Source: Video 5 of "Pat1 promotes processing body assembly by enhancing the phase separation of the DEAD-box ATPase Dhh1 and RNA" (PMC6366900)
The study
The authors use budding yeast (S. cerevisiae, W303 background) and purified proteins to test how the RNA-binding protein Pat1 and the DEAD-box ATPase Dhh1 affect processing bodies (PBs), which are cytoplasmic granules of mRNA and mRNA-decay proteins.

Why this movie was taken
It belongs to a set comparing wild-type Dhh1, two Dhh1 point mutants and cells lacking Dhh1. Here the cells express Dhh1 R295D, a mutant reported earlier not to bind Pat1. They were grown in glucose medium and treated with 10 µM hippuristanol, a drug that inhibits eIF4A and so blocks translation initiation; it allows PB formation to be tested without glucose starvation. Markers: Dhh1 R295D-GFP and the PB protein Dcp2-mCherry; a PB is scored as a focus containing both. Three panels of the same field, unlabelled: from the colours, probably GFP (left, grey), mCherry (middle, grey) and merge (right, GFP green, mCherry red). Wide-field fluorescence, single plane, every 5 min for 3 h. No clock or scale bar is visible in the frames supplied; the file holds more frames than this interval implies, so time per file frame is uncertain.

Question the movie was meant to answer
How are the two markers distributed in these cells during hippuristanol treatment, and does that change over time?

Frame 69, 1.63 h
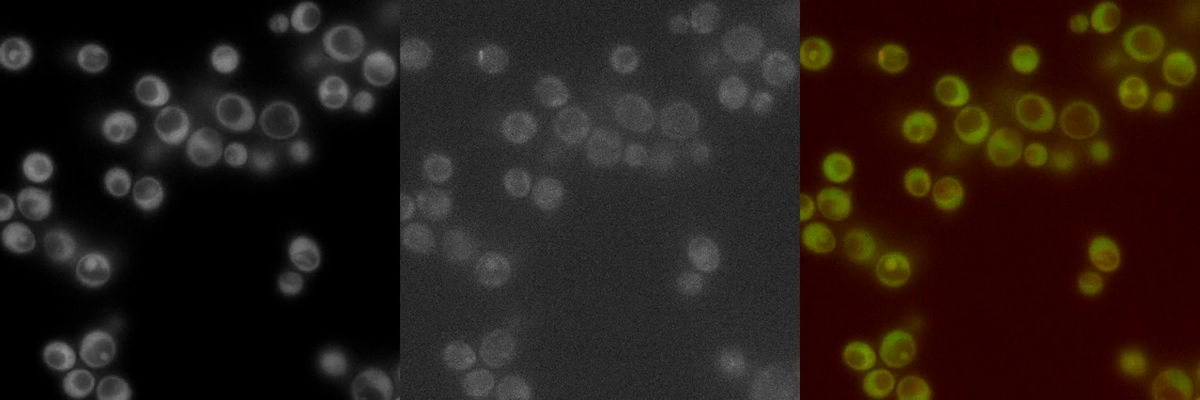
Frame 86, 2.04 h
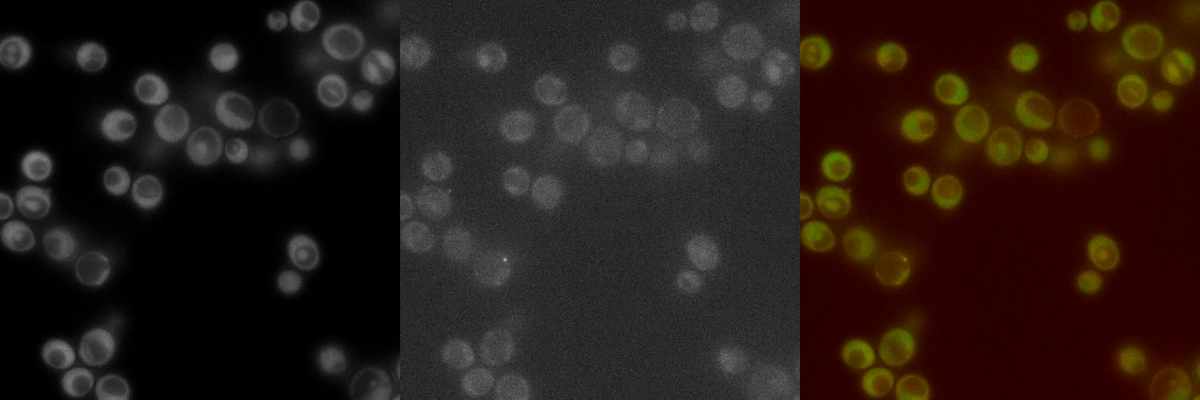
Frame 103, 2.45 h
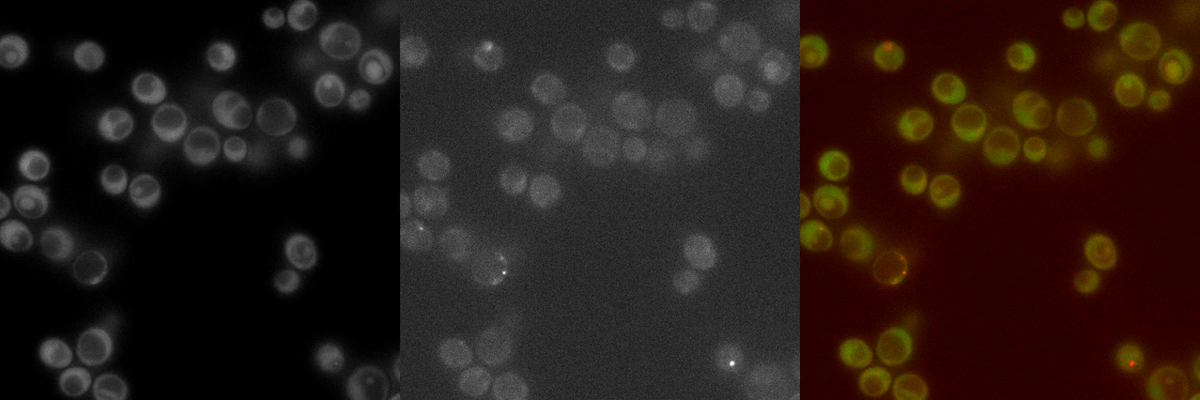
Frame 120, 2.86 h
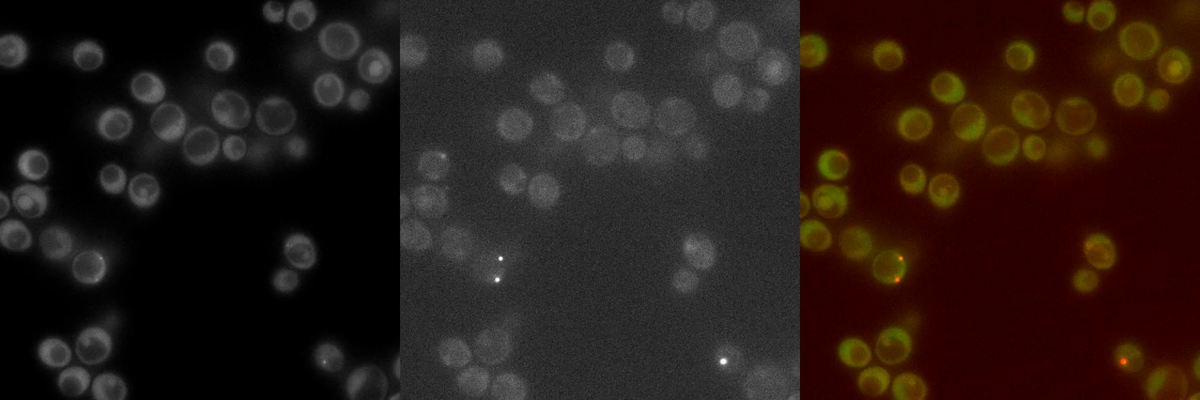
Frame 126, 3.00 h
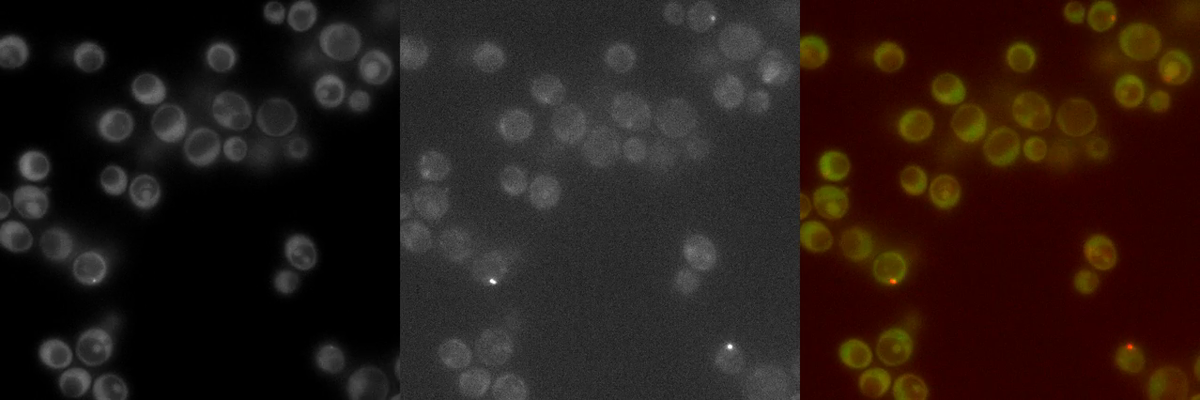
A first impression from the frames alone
Static small Dcp2 rim foci become fewer and brighter once the cell regains Dhh1 signal. Seen: from about 2.04 to 2.64 h several small Dcp2 spots, some with Dhh1 points, sit almost fixed along one part of the rim. After Dhh1 brightens at about 2.74 h they give way to two bright Dcp2 foci (2.86-2.90 h) and then one elongated focus (3.00 h). Inference: assemblies may have nucleated in a stiffened cytoplasm where they could not meet, then merged or coarsened when it became fluid again. This would be a natural arrest-and-release test of coarsening in a strain where Dhh1 rarely joins PBs. Single-plane sampling could also produce the apparent loss of spots.

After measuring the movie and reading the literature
Nearly still protein spots regroup in one cell
In one drug-treated yeast cell whose green signal fell by about half for roughly half an hour, small spots of an mRNA-decapping protein sat nearly still along the cell edge, and 5-10 minutes after the green signal returned one or two much brighter spots were seen instead; a second cell with a shorter dip made spots that simply vanished.

What is missing comes first: no pH probe, tracer particle or z-stack exists here, and the only substitute for cytoplasmic mobility, persistence of GFP texture, did not loosen when GFP returned. Arrest and release of the cytoplasm is therefore untested at best. The sequence rests on 1 cell.

Hippuristanol-treated cells whose Dhh1 cannot bind Pat1 mostly keep Dcp2 diffuse. One vacuole-filled cell behaves as the first reader described. The movie's 128 frames are only 30 exposures. From exposure 19 to 25 the cell's Dhh1-GFP falls by almost half while mCherry stays level. Dcp2 foci appear at three places on one side of the rim and barely move for five intervals, whereas foci elsewhere usually move several pixels or leave the plane, though mostly in cells of other shape. GFP returns at exposure 26. At 28 there are two saturated foci, at 29 one elongated focus.

'Regains Dhh1' is probably the wrong wording. The returning image is the earlier one multiplied by about 1.8, under translation block, which favours unquenching. Against this, the pattern did change during the fall, and the second cell's return was not clean scaling. Acidification is a guess consistent with these data.

The second dipping cell speaks for one half and against the other. It dimmed at the same exposure and carried five rim foci one exposure later, when GFP had already returned; then they vanished. So dip with foci is 2 of 2 cells, coarsening 1 of 2. No dip was found in Videos 1-4 (0 of 4).

Merging alone does not explain the bright foci: the upper one tripled in place, and the compact sum rose at least 78%, or 38% with a wider, noisier mask, while cell mCherry was nearly flat. Recruitment from dispersed Dcp2 or from outside the plane must contribute. The last, double-looking focus may be a merger, or the upper focus may have left the plane. Late foci also form without any dip, so coincidence remains plausible.

Figure 3, which shows this experiment, counts PBs per cell and does not show the episode; text passages read do not mention it. Reversible immobilisation and assembly on acidification are known (PMC4850707), and hindered coalescence in caged cytoplasm is discussed in PMC10312499. What is left is a spontaneous single-cell episode, of modest interest, needing a pH sensor and z-stacks over many vacuole-filled cells.

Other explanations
The explanations overlap; likelihoods need not sum to one.
1. Single-plane sampling: other foci enter and some leave focus (40%). For: one wide-field plane, 5-min gaps, a different GFP section at a27-a29, upper focus gone at a29. Against: upper focus brightened in place; sites steady for six exposures. Not excluded.
2. Ordinary late Dcp2 focus growth, coincident with GFP return (30%). For: late foci without dips here and in Video 4; n=1; second cell did not coarsen. Against: only the 5-10 min timing.
3. Thin cytoplasm round a large vacuole is enough to hold foci still (30%). For: texture does not loosen on recovery. Against: no comparison with undimmed thin-rim cells carrying foci could be made.
4. Pure merging after release (10%). For: fewer, final focus double-looking. Against: in-plane sum not conserved.
5. True loss and regain of Dhh1 (10%). Against: 1.77-fold return within 5 min with same pattern.
6. Movement of Dhh1 out of plane and back (20%). For: pattern change at the fall. Against: unchanged pattern at return.
7. Illumination, codec or repeated-frame artefact (<3%). Against: neighbour GFP steady, 58 to 61 at the dip, 53 to 57 at the return; held frames identified. One oddity: both cells dim at the same exposure, a20, so a local disturbance of the field is not excluded.

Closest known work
Nearest: PMC4850707 (opened by passages). Acidifying yeast cytosol reduces particle mobility within minutes, reversibly, and drives protein assembly. Same: reversible low-mobility state with assemblies. Differs: imposed with DNP or energy depletion, measured with tracers. Left as new: only that a dip-and-return of GFP with Dcp2 rim foci arises in single cells without imposed acidification, and in one of them precedes brighter foci.
PMC10312499 (opened by passages): condensates often nucleate at many sites then fuse; crowded or caged environments inhibit coalescence; P-body formation fluidises cytoplasm. Same concept; differs in being population glucose starvation.
PMC4811765 (opened by passages): starvation confines mRNPs; abstract argues against pH or ATP as the cause.
PMC7449696 (opened by passages): transient acidification by pHluorin, with translation block; heat shock, not PBs.
PMC5096884 (opened by passages): Dhh1 ATPase and Not1 in PB turnover.
PMC9156751 (abstract opening only): dynamic arrest of Dhh1 droplets in vitro.

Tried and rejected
First dip detector missed the second cell; negatives discarded. The disc detector found 9 events in the main movie: 6 in or beside the second cell, the target's return, one at the same place at a3-a4 (ratio 0.79, unexamined; the second cell or a neighbour) and one at the bottom-right edge cell (a16-a17, confounded by motion at the image edge). First trace of the second cell was wrongly centred, redone in a check. Texture correlation failed as a mobility test. Focus tracking in Video 1 gave no links and crashed. Video 2 was used only for dip detection, Video 6 only viewed.

